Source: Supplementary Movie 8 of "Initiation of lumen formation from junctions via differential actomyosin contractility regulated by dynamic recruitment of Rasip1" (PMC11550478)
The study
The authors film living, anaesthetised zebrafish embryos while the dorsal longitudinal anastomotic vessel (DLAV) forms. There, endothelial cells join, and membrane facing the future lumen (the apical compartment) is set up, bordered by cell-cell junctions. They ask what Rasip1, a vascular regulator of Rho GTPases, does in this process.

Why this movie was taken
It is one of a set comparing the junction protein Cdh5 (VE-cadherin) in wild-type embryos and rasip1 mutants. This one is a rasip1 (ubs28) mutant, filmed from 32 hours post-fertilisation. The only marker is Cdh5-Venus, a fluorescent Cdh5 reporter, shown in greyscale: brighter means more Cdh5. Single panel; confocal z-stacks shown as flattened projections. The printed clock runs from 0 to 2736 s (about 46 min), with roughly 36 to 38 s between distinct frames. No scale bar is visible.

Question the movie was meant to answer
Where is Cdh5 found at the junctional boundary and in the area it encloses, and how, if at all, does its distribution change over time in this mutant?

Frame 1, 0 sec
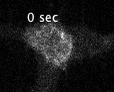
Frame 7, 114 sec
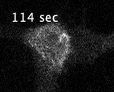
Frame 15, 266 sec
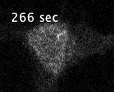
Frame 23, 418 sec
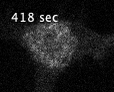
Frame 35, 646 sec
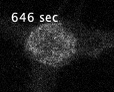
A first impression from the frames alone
A two-limbed Cdh5 loop forms at the rim, collapses to a bar and leaves an inner focus as the contact expands past it. Seen: the rim cluster becomes an arch with two limbs around a small dim pocket (114 to 152 s), collapses into a short bar (228 to 304 s), then shrinks to an inner focus (532 to 608 s). Meanwhile the boundary on that side moves outward toward the arm, so the focus ends up inside. Known: junction-based lamellipodia in zebrafish endothelium lay down a new junction ahead of the old one, giving a transient double junction. Inference: this could be one protrusive cycle in which the old junction is stranded inside and dispersed. That would let outward advance, rather than inward pulling, put junctional Cdh5 inside the enclosed membrane of this mutant. A tiny secondary adhesion ring that closed is another possibility.

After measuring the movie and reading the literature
Junction cluster left inside as contact edge re-expands
In one mutant blood-vessel contact, a bright hook of junction protein stays almost still and fades while the edge of the contact moves outward past it, although just beside it the old edge moves inward.

The cause of this event cannot be settled here: there is one marker, a flattened projection, and no F-actin or ZO1. What can be measured is what moved.

When two sprouts join, their shared membrane should keep cadherin only at the rim. In rasip1 mutants Cdh5 remains inside. The question is whether this event shows Cdh5 pulled in, or left behind as the contact grows outward.

A bright hook appears at the upper right rim at 114-190 s, at the same place in three successive images. By raw contrast it gives the two strongest arches of 73 time points. Divided by local brightness it is ordinary, so it is a bright open hook rather than a distinctive loop; a closed ring is not supported. It shortens to a bar, then an inner spot, losing about a third of its peak while the membrane around it dims by a tenth.

The cluster then stays at its distance from the centre, 17.0 to 17.3 px, while the edge moves from 24.2 to 28.6 px. Three centres agree, and the stalk and arm hold within about 1.5 px until 342 s. At this spot, edge advance opens the gap.

Three things limit the first reader's interpretation. The hook precedes the advance, so its two limbs are not simply the old and new junctions of one protrusion. Just below, the old rim moves inward, 19 to 13 px by 266 s, while a dim lobe extends outside it and later fills; with a later window that inward step nearly vanishes. And of nine ray-epochs in which the edge advanced, the inner ridge stayed still in two, both from this event, moved inward in two and followed outward in five. Stranding is therefore not the rule even in this contact.

The paper already shows the event: Fig. 4B marks the same cluster and new boundary junction at the same times, and the text says new Cdh5 is deposited at the boundary while old fragments detach and move inward. Figs 2, 3, 9, S2 and S3 do not separate edge advance from cluster motion. Junction-based lamellipodia have the same order of events, but there the old junction is pulled forward and merges.

Movie 9 offers one likely repeat and one ambiguous site. Wild type also shows a lagging inner strand that fades, so mutant specificity is not established. The remaining new point is narrow: at one cluster, in one contact, the edge moved and the cluster did not.

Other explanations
(1) Inward pulling alone (authors' reading), ~20%: supported by the neighbouring rim (19 to 13 px, though smaller with a later window), their PIV map, photoconversion and Myl9a data; not by this cluster's radius. (2) Ordinary JBL cycle making both limbs, ~10%: lobe and tempo fit, and 5 of 9 ridges do follow outward; but the arch precedes the advance and this cluster does not follow. (3) Tilted or folded single junction, or z movement, ~15%: not excluded; lobe filling and fading could be partly tilt. (4) Closed secondary adhesion ring: disfavoured, ring template not raised. (5) Drift, bleaching, noise: drift small to 342 s; focal loss (~a third) exceeds apical loss (~a tenth). Noise cannot explain the cluster, but the arch's shape contrast is not exceptional after normalisation.

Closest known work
Nearest: PMC11550478 (source, opened): same event, read as detachment with inward movement plus new boundary junction. Left as new: only that, at this one cluster, the gap opens by edge advance. PMC6119192 (opened at passages): zebrafish JBLs, diffuse VE-cadherin ahead of a retained junction, new distal junction, about one per 6 min; same order, but there the old junction is pulled forward and merges. PMC8380458 (opened at passages): rasip1 mutants, ectopic VE-cadherin within the ring in ~53% of anastomoses; no such kinematics in those passages. PMC7815704 and PMC5738342 (abstracts only, not opened): JAIL lamellipodia in endothelium.

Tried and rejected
Closed ring. Arch as exceptional in shape contrast: fails after brightness normalisation. Stranding as the rule in this movie: 2 of 9 ray-epochs, both this event. Whole-field drift to 342 s. Choice of centre: 3 of 3 agree. Movie 9 top as a clean repeat: drift. Wild-type cell body as drift reference: too noisy. A first slow ring script returned nothing and is not counted.

